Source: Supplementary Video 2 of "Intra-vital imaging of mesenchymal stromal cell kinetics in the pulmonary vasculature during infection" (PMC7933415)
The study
The authors examine how MSCs behave in lung vessels, using a microfluidic flow system in vitro and intravital microscopy of the mouse lung.

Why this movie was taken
It belongs to the in vitro flow experiments, where monocytes serve as the comparison cells for MSCs. Fluorescently labelled human U937 monocytes (green) are passed through a collagen-coated BioFlux channel lined with a confluent monolayer of human pulmonary microvascular endothelial cells, which were treated with TNF-α (20 ng/mL, 4 h) beforehand. The stated wall shear stress is 2 dyne/cm². The endothelial cells are not described as labelled. Single panel, recorded on an inverted microscope; frame interval, duration, flow direction and scale are not stated. The file caption gives only the video number; the cell type is taken from the main text, and one other passage cites this video number for lung imaging, so the identification is not fully certain.

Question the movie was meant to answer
How do the labelled cells behave as they are carried over the endothelial layer under flow?

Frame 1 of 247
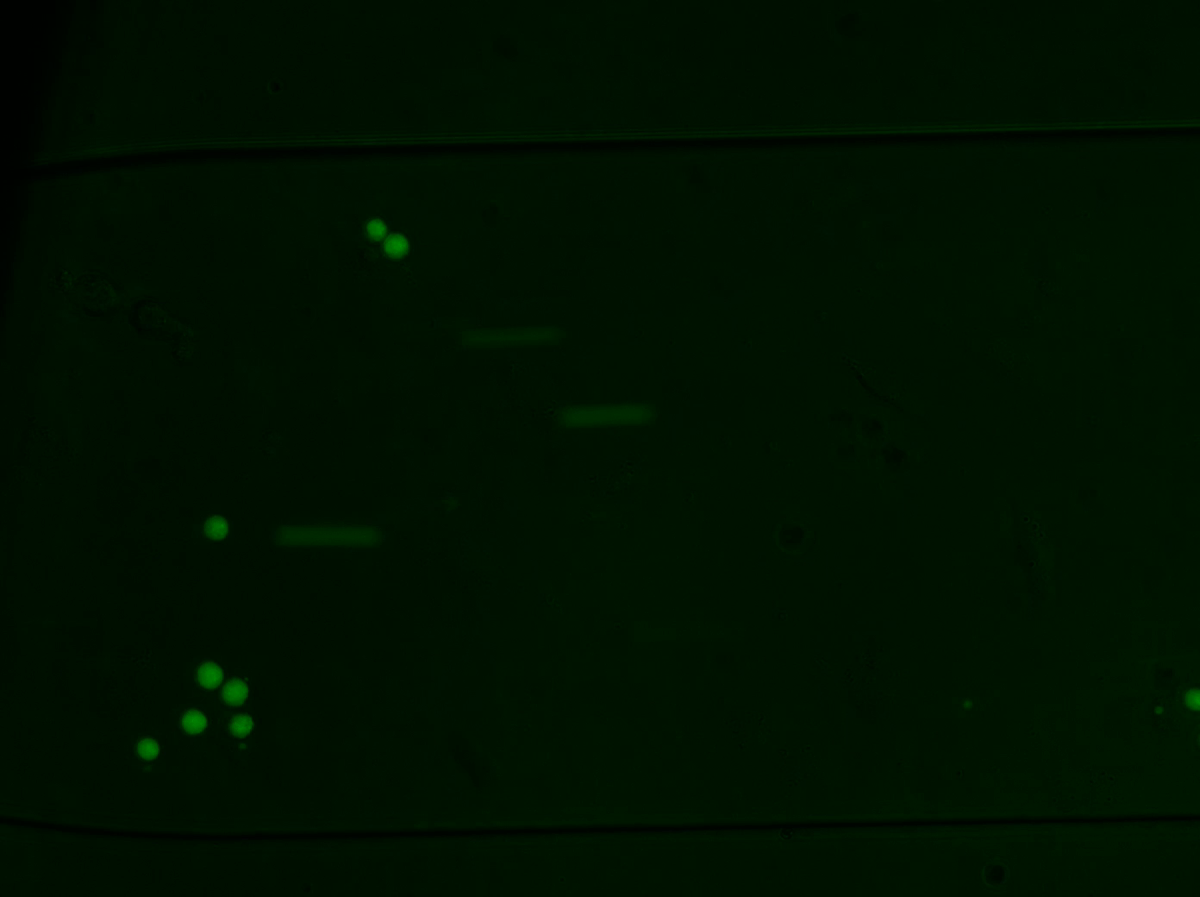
Monocytes are being carried through a channel lined with lung microvascular endothelium, a model of how an inflamed vessel captures leukocytes from moving blood. In other work, TNF-α drives NF-κB in endothelial cells, so that within about four hours they display E-selectin, VCAM-1 and ICAM-1. U937 cells carry the partners: PSGL-1, whose brief, fast-breaking selectin bonds support tethering and rolling, and the integrins VLA-4 and LFA-1, which can hold a cell firmly. Shear opposes this by dragging on any bound cell. The experiment asks which outcome wins: passing by, rolling or arrest. None of these molecules is labelled here, and the endothelium is too faint to confirm that it is confluent.

Both free and apparently captured states are already present. Three monocytes travel several cell diameters during a single exposure, smearing into dim streaks along the channel, so they are probably unattached. About nine others stay sharp and round, so they are bound or moving very slowly; one frame cannot separate arrest from slow rolling. Their round outlines show no obvious spreading or crawling. Several sit in a loose group, perhaps over a more adhesive endothelial patch, or because bound cells helped catch later arrivals.

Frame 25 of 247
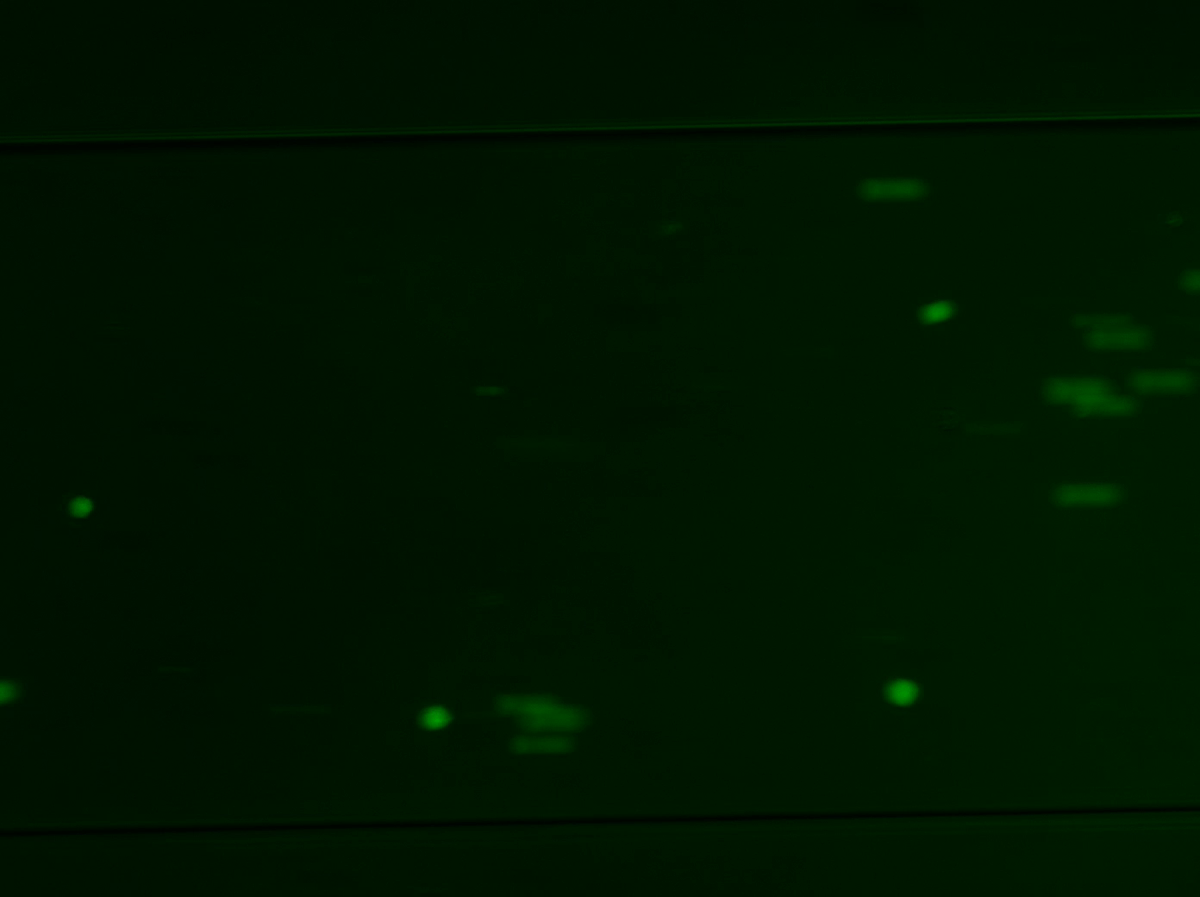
The monocytes seen earlier are firmly arrested rather than slowly rolling: while the view is still, through frame 19, each keeps its position and round shape. Their bonds to the endothelium therefore withstand the drag, probably through integrins such as VLA-4 binding VCAM-1, although the movie cannot identify the bond. Free cells stream past at about 5 to 9 cell diameters per frame, consistent with slower flow near the wall.

The lower group briefly slows monocytes that graze it, yet captures none. One meets its edge at frame 9, its streak shortened, at about 5.5 diameters per frame, and then speeds up to about 8. Another crosses the group at frame 18 at roughly 4.5 and leaves at about 6. A glancing collision, slower flow close to bound cells or a very brief tether could each do this, and secondary capture gains no support.

From frame 20 the view moves along the channel, reversing how motion looks. The arrested group smears as a unit, so it is not being torn loose. At frame 25 about ten cells share similar short smears, including a trio and a looser cluster, and are probably attached to a new stretch of endothelium. The few sharper cells probably travel with the moving view, which suggests that flow runs in the same direction.

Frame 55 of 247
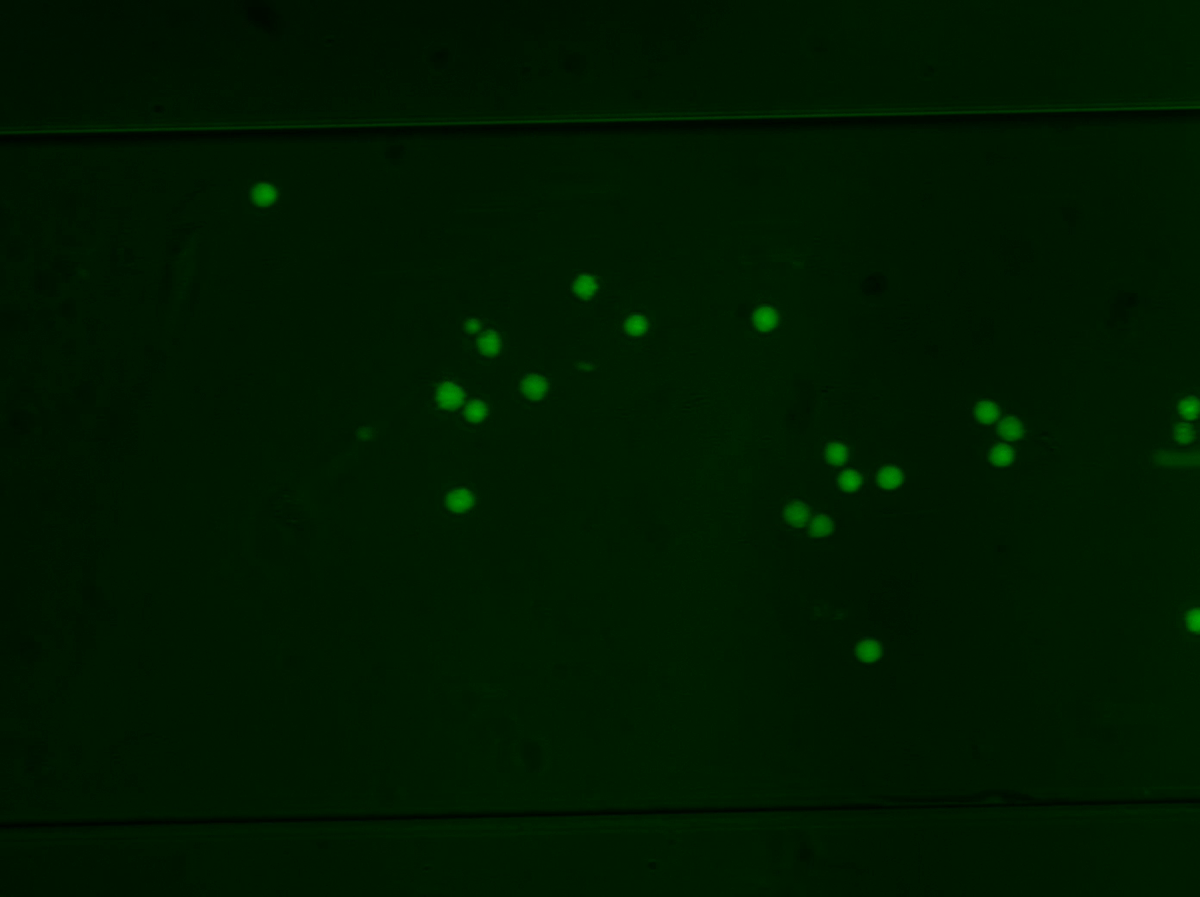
The monocytes on this new stretch of endothelium are firmly arrested, and over this interval no bound cell is gained or lost on it. Once the view settles by frame 30, the cells that were smeared at frame 25 reappear round and sharp in the same arrangement, confirming that they were attached. After frame 40 they all shift together, in step with fixed marks outside the channel, so the view is moving and the cells are not rolling.

About twenty bound cells fill this view, so capture has been frequent here at some earlier time, although none is caught now. Free monocytes still stream past as streaks. One slower cell moves at about 5 diameters per frame at frames 29 to 31, passing a rough spot on the endothelium and coming up directly behind a bound cell. It then slips past that cell at about 7, without stopping. It may have run low along the wall and been lifted over its bound neighbour into faster flow, although a very brief tether cannot be excluded.

Many bound cells sit in touching pairs and trios beside bare stretches, which may reflect patchy endothelial adhesiveness, earlier cell-assisted capture or cells arriving as aggregates. They stay round without clear spreading or crawling; one has a roughened rim, possibly small surface projections.

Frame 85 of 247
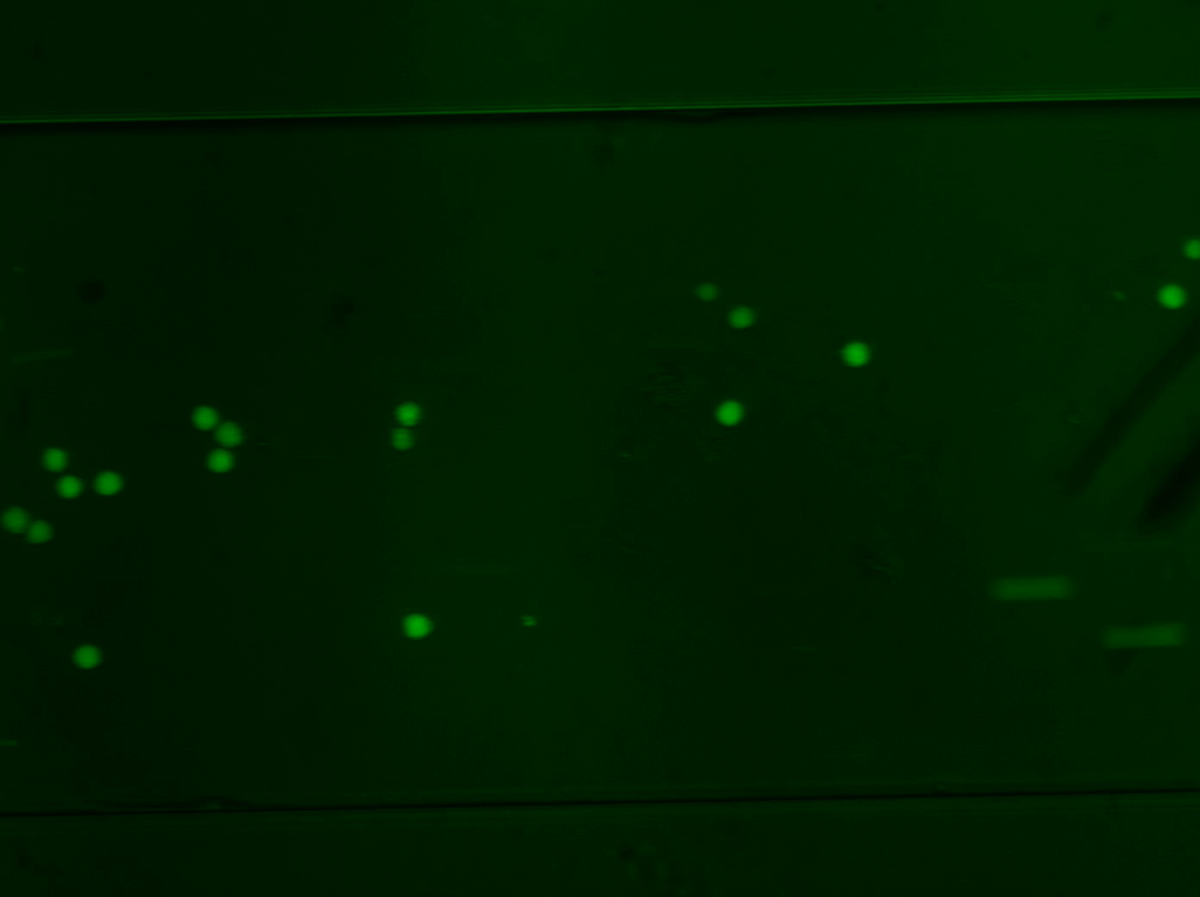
The arrested monocytes keep holding against flow, and nothing here shows rolling, detachment or new capture. The view is now sweeping steadily along the channel, as a survey of the endothelium. The trio, the pairs and their single neighbours all move with marks on the channel, and their spacing stays the same to within a small fraction of a cell diameter. Even slow rolling by individual cells would have distorted that pattern.

The monocytes that come into view ahead were probably already attached and show how far capture extends: a loose group of four, then two more, separated by bare endothelium. Adhesion is therefore uneven along the channel, and thinner here than in the cluster just passed. Free monocytes still pass as streaks about three cell diameters long, some blurred, probably because they travel above the endothelial plane. None is seen to stop. One that threads the upstream cluster dips from about 6.5 to 5.3 diameters per frame between frames 64 and 65, then recovers to about 7, as if it brushed bound cells or the slower flow around them. Small fluorescent specks also stay fixed, perhaps cell fragments. The arrested cells remain round, without visible spreading.

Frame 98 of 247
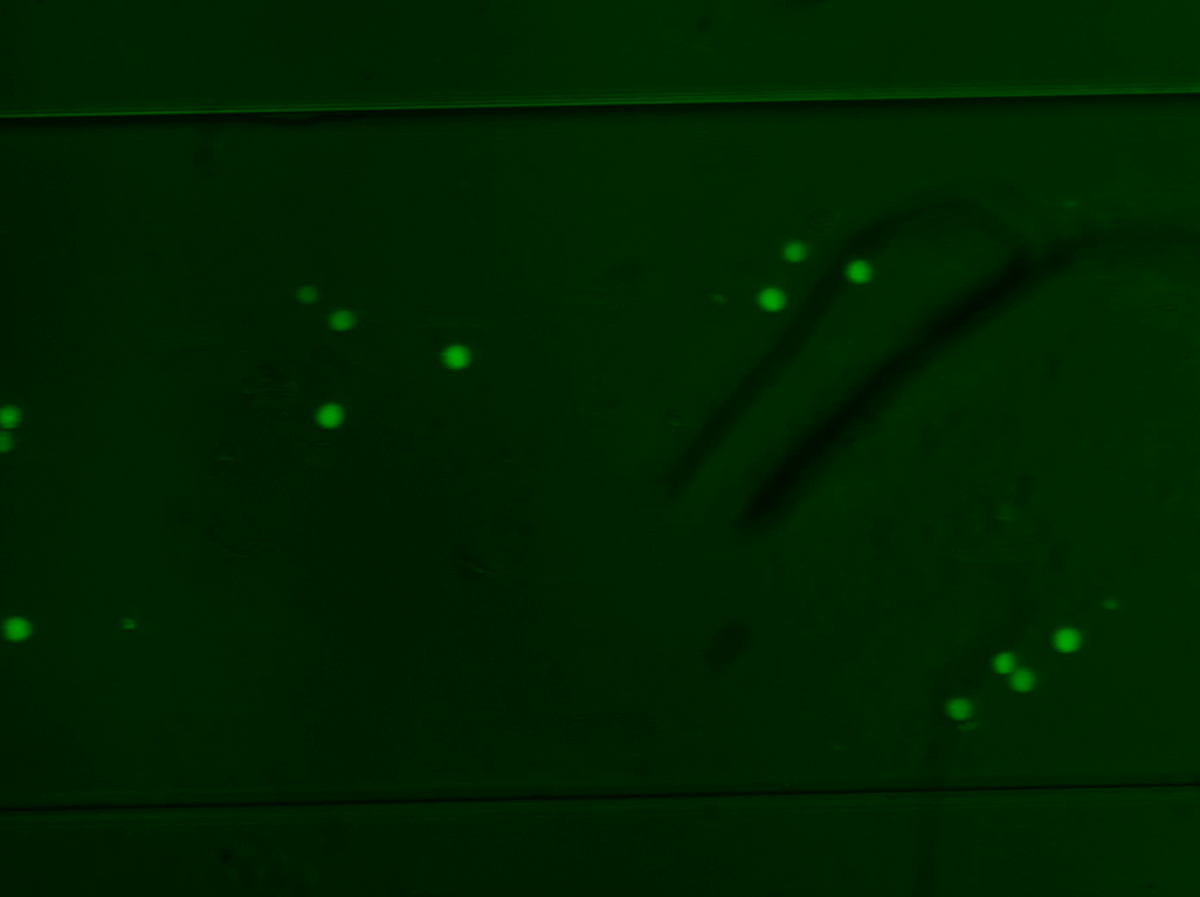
The arrested monocytes still hold against shear, and none visibly rolls, detaches or is newly captured. As the survey moves on, the loose group of four, the next group and a small fixed speck all shift by the same distance, so their bonds hold without measurable slip. The cells look slightly widened along the channel, which is probably motion blur rather than spreading.

The newly exposed stretch extends the pattern of uneven capture. The "two more" cells of my last note are really a trio, and one of its members lies on a dark, forked band that crosses the floor, perhaps a fold in the cell layer or its collagen coat. Near the opposite side wall four monocytes, two of them touching, sit in an oblique row beside a fainter dark line. In other flow assays, cells caught with help from bound neighbours often form strings along the flow. This row runs obliquely to the channel axis, so a local adhesive patch, or surface relief along such a fold, is at least as likely, though its formation was not seen.

After the two streaks at frame 85, free monocytes appear only as faint trails, so there was little chance here to watch a capture. A thin body, probably a fragment, creeps along near that side wall at about 3.7 cell diameters per frame and slows to about 2.4 as it reaches the first cell of the row at frame 98.

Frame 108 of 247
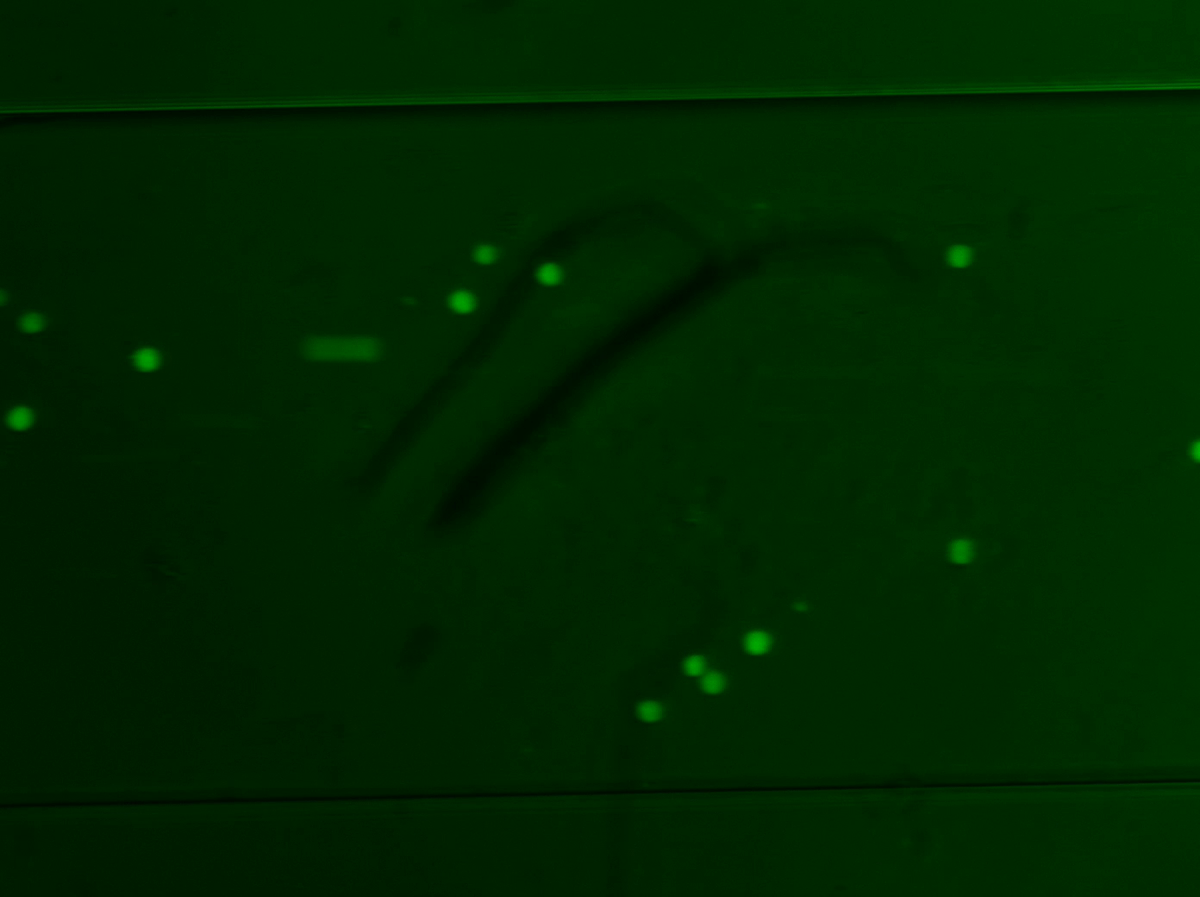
The arrested monocytes resist shear even as a free monocyte streams past them. Between frames 106 and 108 what is probably one cell sweeps past the loose group of four, covering about fourteen cell diameters relative to the endothelium. Its path overlaps one bound monocyte to within about half a cell width, yet it neither slows nor stops and the bound cell is not displaced. It therefore probably flew above its neighbour, where surface adhesion molecules could not engage it. This single pass gives no support for capture by bound cells, but it tests that idea weakly, because contact was unlikely. The thin body that reached the oblique row at frame 98 also moves on, at about 3 diameters per frame.

The free cell heads toward the newly exposed endothelium, which supports the earlier inference that the survey runs downstream. There, two well-separated single monocytes and another just entering view extend the sparse adhesion. Those in full view shift in step with the upstream groups, so they too are held without measurable rolling. Monocytes can thus be held without touching neighbours, although how these arrived was not seen.

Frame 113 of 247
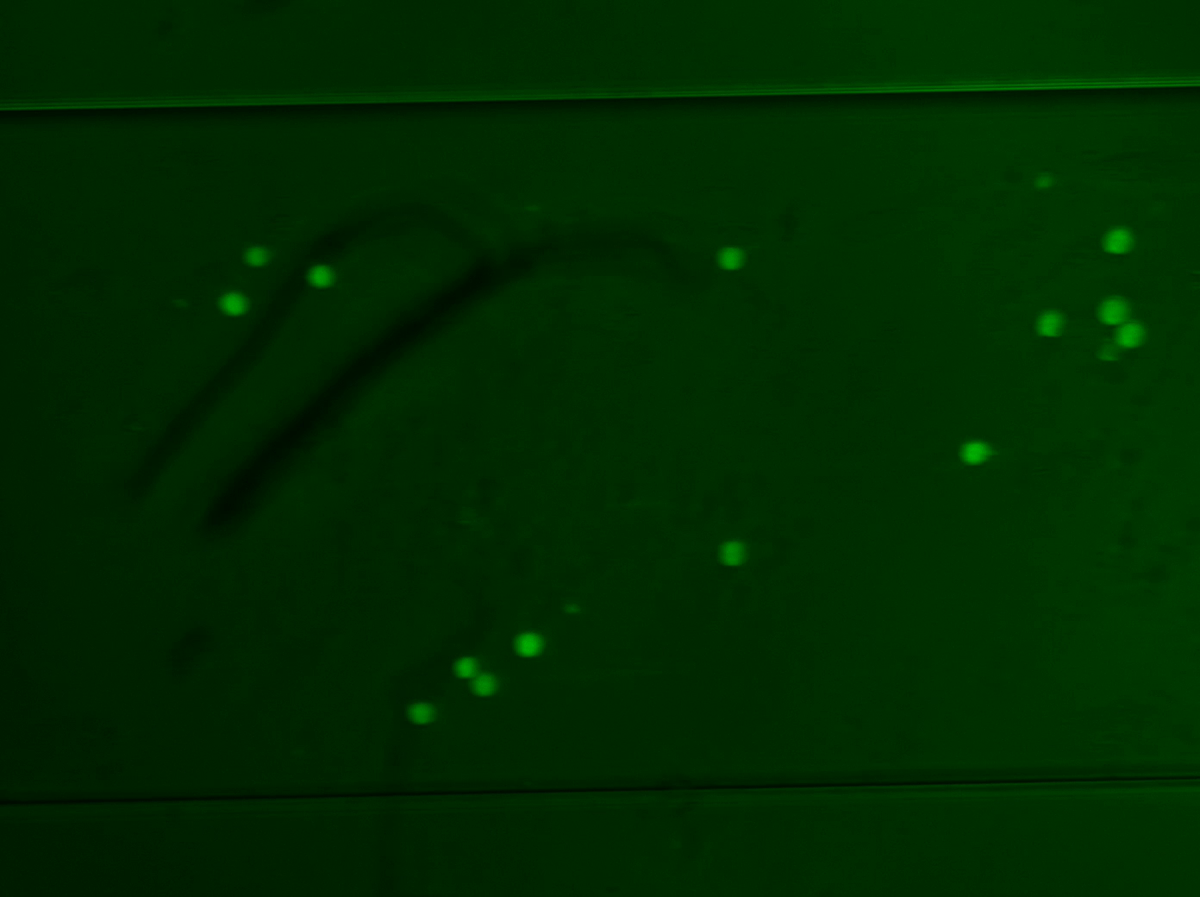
The flow carries two free monocytes over this endothelium too fast for capture, while bound cells hold. The cell that passed the loose group keeps covering about seven cell diameters per frame relative to the endothelium through frame 112, with no pause that would signal tethering. A fainter monocyte follows at about nine. In laminar flow, speed rises away from the wall, so both probably travel above the reach of adhesion molecules, the fainter one higher. Both pass about three cell diameters to the side of bound cells. Their absence at frame 113 is not capture: the view jumps about three times its usual step, so they probably left it. Their direction strengthens the case that the survey runs downstream.

Bound monocytes keep their spacing through that jump. Ahead, a touching pair and two nearby singles form another patch, with small dim bodies that may be fragments. The single cell upstream of them bears a short tip pointing downstream. In other work membrane tethers trail upstream, so this is probably not an anchor.

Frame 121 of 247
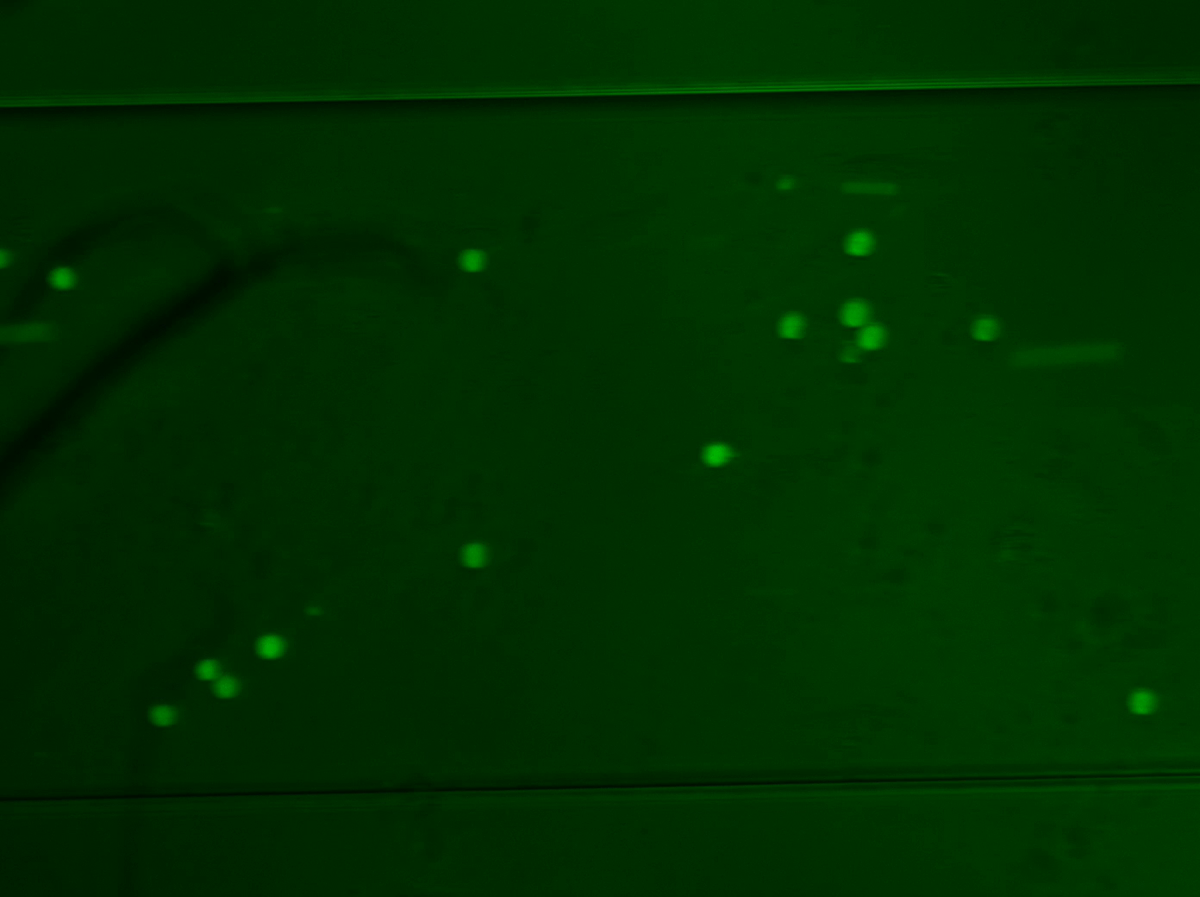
Free monocytes keep outrunning capture, and flow layering probably explains why. Relative to the endothelium, three cells tracked here hold nearly steady speeds of roughly 5.5, 9 and 10.5 cell diameters per frame. Faster cells leave longer streaks, and none shows the stop-and-go motion of tethering. The slowest, which has the best chance to engage the endothelium, travels near a side wall. Drag from that wall, a lower height or both could slow it, so its speed alone does not show transient bonding.

At frame 117 the middle-speed monocyte passes within half a diameter of the bound cell with the short tip. Neither is visibly affected, again suggesting passage overhead. The tip still points downstream, so it is a lasting feature, though its nature is unclear. The fastest cell skirts the touching pair without joining it.

Every bound monocyte followed keeps its spacing. Two more singles appear downstream, extending the sparse adhesion. The steady tracks now make the flow direction quite secure: the survey runs downstream.

